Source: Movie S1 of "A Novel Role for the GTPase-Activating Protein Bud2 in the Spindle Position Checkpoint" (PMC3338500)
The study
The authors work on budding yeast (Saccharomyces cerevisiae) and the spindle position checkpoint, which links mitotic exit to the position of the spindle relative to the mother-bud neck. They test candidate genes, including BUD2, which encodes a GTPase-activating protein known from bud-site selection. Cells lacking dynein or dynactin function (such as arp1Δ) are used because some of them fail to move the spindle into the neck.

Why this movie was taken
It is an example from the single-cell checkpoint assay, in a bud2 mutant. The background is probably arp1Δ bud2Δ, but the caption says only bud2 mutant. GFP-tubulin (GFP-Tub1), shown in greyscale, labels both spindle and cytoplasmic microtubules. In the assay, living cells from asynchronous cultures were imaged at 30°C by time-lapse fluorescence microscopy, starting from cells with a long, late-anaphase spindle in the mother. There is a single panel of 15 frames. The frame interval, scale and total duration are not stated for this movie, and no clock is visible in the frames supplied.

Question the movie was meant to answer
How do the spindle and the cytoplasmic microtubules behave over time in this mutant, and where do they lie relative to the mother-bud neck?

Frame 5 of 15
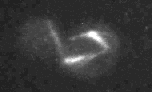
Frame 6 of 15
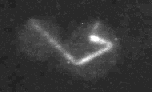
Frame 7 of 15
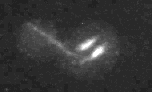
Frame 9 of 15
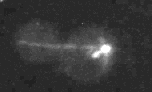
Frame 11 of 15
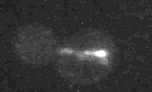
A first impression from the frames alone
Neck contact may pass from one pole to the other as the spindle comes apart. Seen: through frame 6 the bud microtubule joins the bend at the neck-proximal pole, while the distal pole's fibre stays in the mother. In frame 7 the bud fibre fades before clearly reaching a bar. In frame 8 it seems to end freely inside the mother, short of both bars, and a fibre from the other bar, probably the former distal pole, reaches the neck and crosses it. In frame 9 there is one track with a faint gap. In frame 10 the bud part has gone and a fibre from the bright focus runs to the neck. Inference: the original bud microtubule may have detached from its pole while the second pole gained neck contact. If so, a microtubule occupying the neck in frames 8-9 would not mean that a pole is tethered there, and a simple occupancy score would miss a change that coincides with apparent spindle breakdown. The summary argues that loss of neck contact was not the trigger; loss of pole attachment remains open. Pole identity after frame 6 is inferred, and the gap could be tilt out of focus.

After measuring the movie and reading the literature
Bud fibre's pole end fades in one frame
In one yeast cell whose spindle falls apart in the wrong place, the fibre reaching into the bud appears to end loose in the mother in a single frame just after breakdown, but one flat, untimed movie cannot show that it let go or that the other spindle pole took over the neck.

The tests that would settle this cannot be run: no z-stack, pole marker, frame interval or second movie exists. Two tests that could be run went partly against the first reading.

This one bud2 cell starts with a long spindle in the mother and a cytoplasmic microtubule bundle running from the neck-side pole into the bud. The bundle is traced unbroken in 6 of 6 frames before breakdown. In frame 7 two separate bars are seen, the first clear breakdown.

The claim that the bud fibre then ends free holds clearly in 1 of 4 claimed frames. In frame 8 it keeps contrast 31-33, then stops about 10 px short of the lower bar; the gap is near fibre-free cytoplasm (8.5 against a 95th to 99th percentile of 7.2-8.5). The weakest stretch is 0.15 of the fibre median, outside the 0.46-0.78 found in six attached frames. Frame 7 is ambiguous because the bars spread haze across the gap. Frame 9 has only a dip of 0.63, within the attached range. In frame 10 the bud part has nearly gone and a fibre joins the bright focus to the neck, as described.

The hand-over is weaker. The second fibre reaches the neck from the upper bar in frame 8 but falls to 0.28 there, also below the attached range, so its crossing is not established. Which bar holds which pole rests on about 33 against 38 px of summed movement, too close to decide. I first read the loose piece as constant in length; re-measured, it is not (57-61, 62-64 and 65-67 px in frames 7-9), and I withdraw that.

So a brief detachment (about 45%) and a hidden or defocused link (about 40%) are nearly level. A true change of poles is 15-20%. Breakdown is visible before the only clear gap, so cause is untested and gains no support.

The source paper uses this movie to state that breakdown occurred with a microtubule in the neck. Figures 1, 2, S1 and Table 1 show no cells. Falk et al. already describe neck-reaching microtubules from one or both poles, score occupancy alone and argue that losing contact is not causal. Detached cytoplasmic microtubules are known in kar1 mutants in G1. What remains new is at most one possible detachment at exit, in one frame of one cell. Adames 2001 and Moore 2009 were not read.

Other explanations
1) Still attached, the joining stretch out of focus or hidden by bar haze: about 40%. For: frame 9 is continuous within the attached range; bars swing strongly; frame 7 is hazy; the second fibre shows a comparable loss (0.28) in frame 8. Against: the frame-8 end is abrupt, with ratio 0.15.
2) Pole identities swapped, so the frame-8 second fibre comes from the original neck-side pole: about 35-40%, compatible with the best explanation or with 1. For: displacement hardly separates the assignments. Against: the lower bar's tail reaches about (80,60), near the old neck-side pole at (76,62).
3) The frame-8 second fibre stops at the neck and the bud-side stub belongs to the first fibre or another: about 30%, compatible with all above. For: the dip to ratio 0.28 at the neck. Against: the stub lines up roughly with it and the overlap near (54,47) is brighter than either arm.
4) The original fibre broke or shortened from its mother end: about 10%; no measurement separates this from release.
5) Splice, bleaching or display artefact: under 5%. Frame differences are even, and gap and fibre are compared within a frame.
Percentages overlap because 2 and 3 can hold with others.

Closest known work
Nearest: PMC4887205 (Falk et al. 2016, opened in part). Same: GFP-tubulin cells with mispositioned spindles; microtubules from one or both poles reach through the neck; contact scored present or absent against breakdown; loss of contact argued not to cause exit. Differs: occupancy only; contact lost about 2-8 min before breakdown, with 3 cells keeping contact but not completing breakdown; no spontaneous detachment or change of pole in the passages read.

PMC6158006 (eLife 2018, opened in part). Same: detached cytoplasmic microtubules in budding yeast. Differs: kar1-delta-15 mutants in alpha-factor (about 40% of cells), G1.

PMC3983083, PMC5981266, PMC3088709, PMC2958848: opened by keyword only; no matching report in the passages returned.
Adames 2001 and Moore 2009 were not found by search and not read; known here only through Falk et al.

Left as new: at most one possible detachment at mitotic exit, in 1 frame of 1 cell.

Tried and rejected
Withdrawn after re-measurement: steady length as a sign of a loose filament. Careful extents vary (66-68, 57-61, 62-64, 65-67 px in frames 6-9).
Withdrawn: frame 9 as a gap (ratio 0.63, within 0.46-0.78 for attached frames), and a confident crossing of the neck by the second fibre (0.28).
Straight-line control on frame 1 failed because the fibre is curved; replaced by ridge tracing. Ridge tracing jumps to the second fibre in frame 8, so straight or hand-placed paths were used there; controls and tests thus differ in path method. The frame-7 control ratio (-0.62) is unusable through bar haze.
Automatic neck finding failed in frame 5. Pole matching by displacement was inconclusive. No other movie exists for a control.

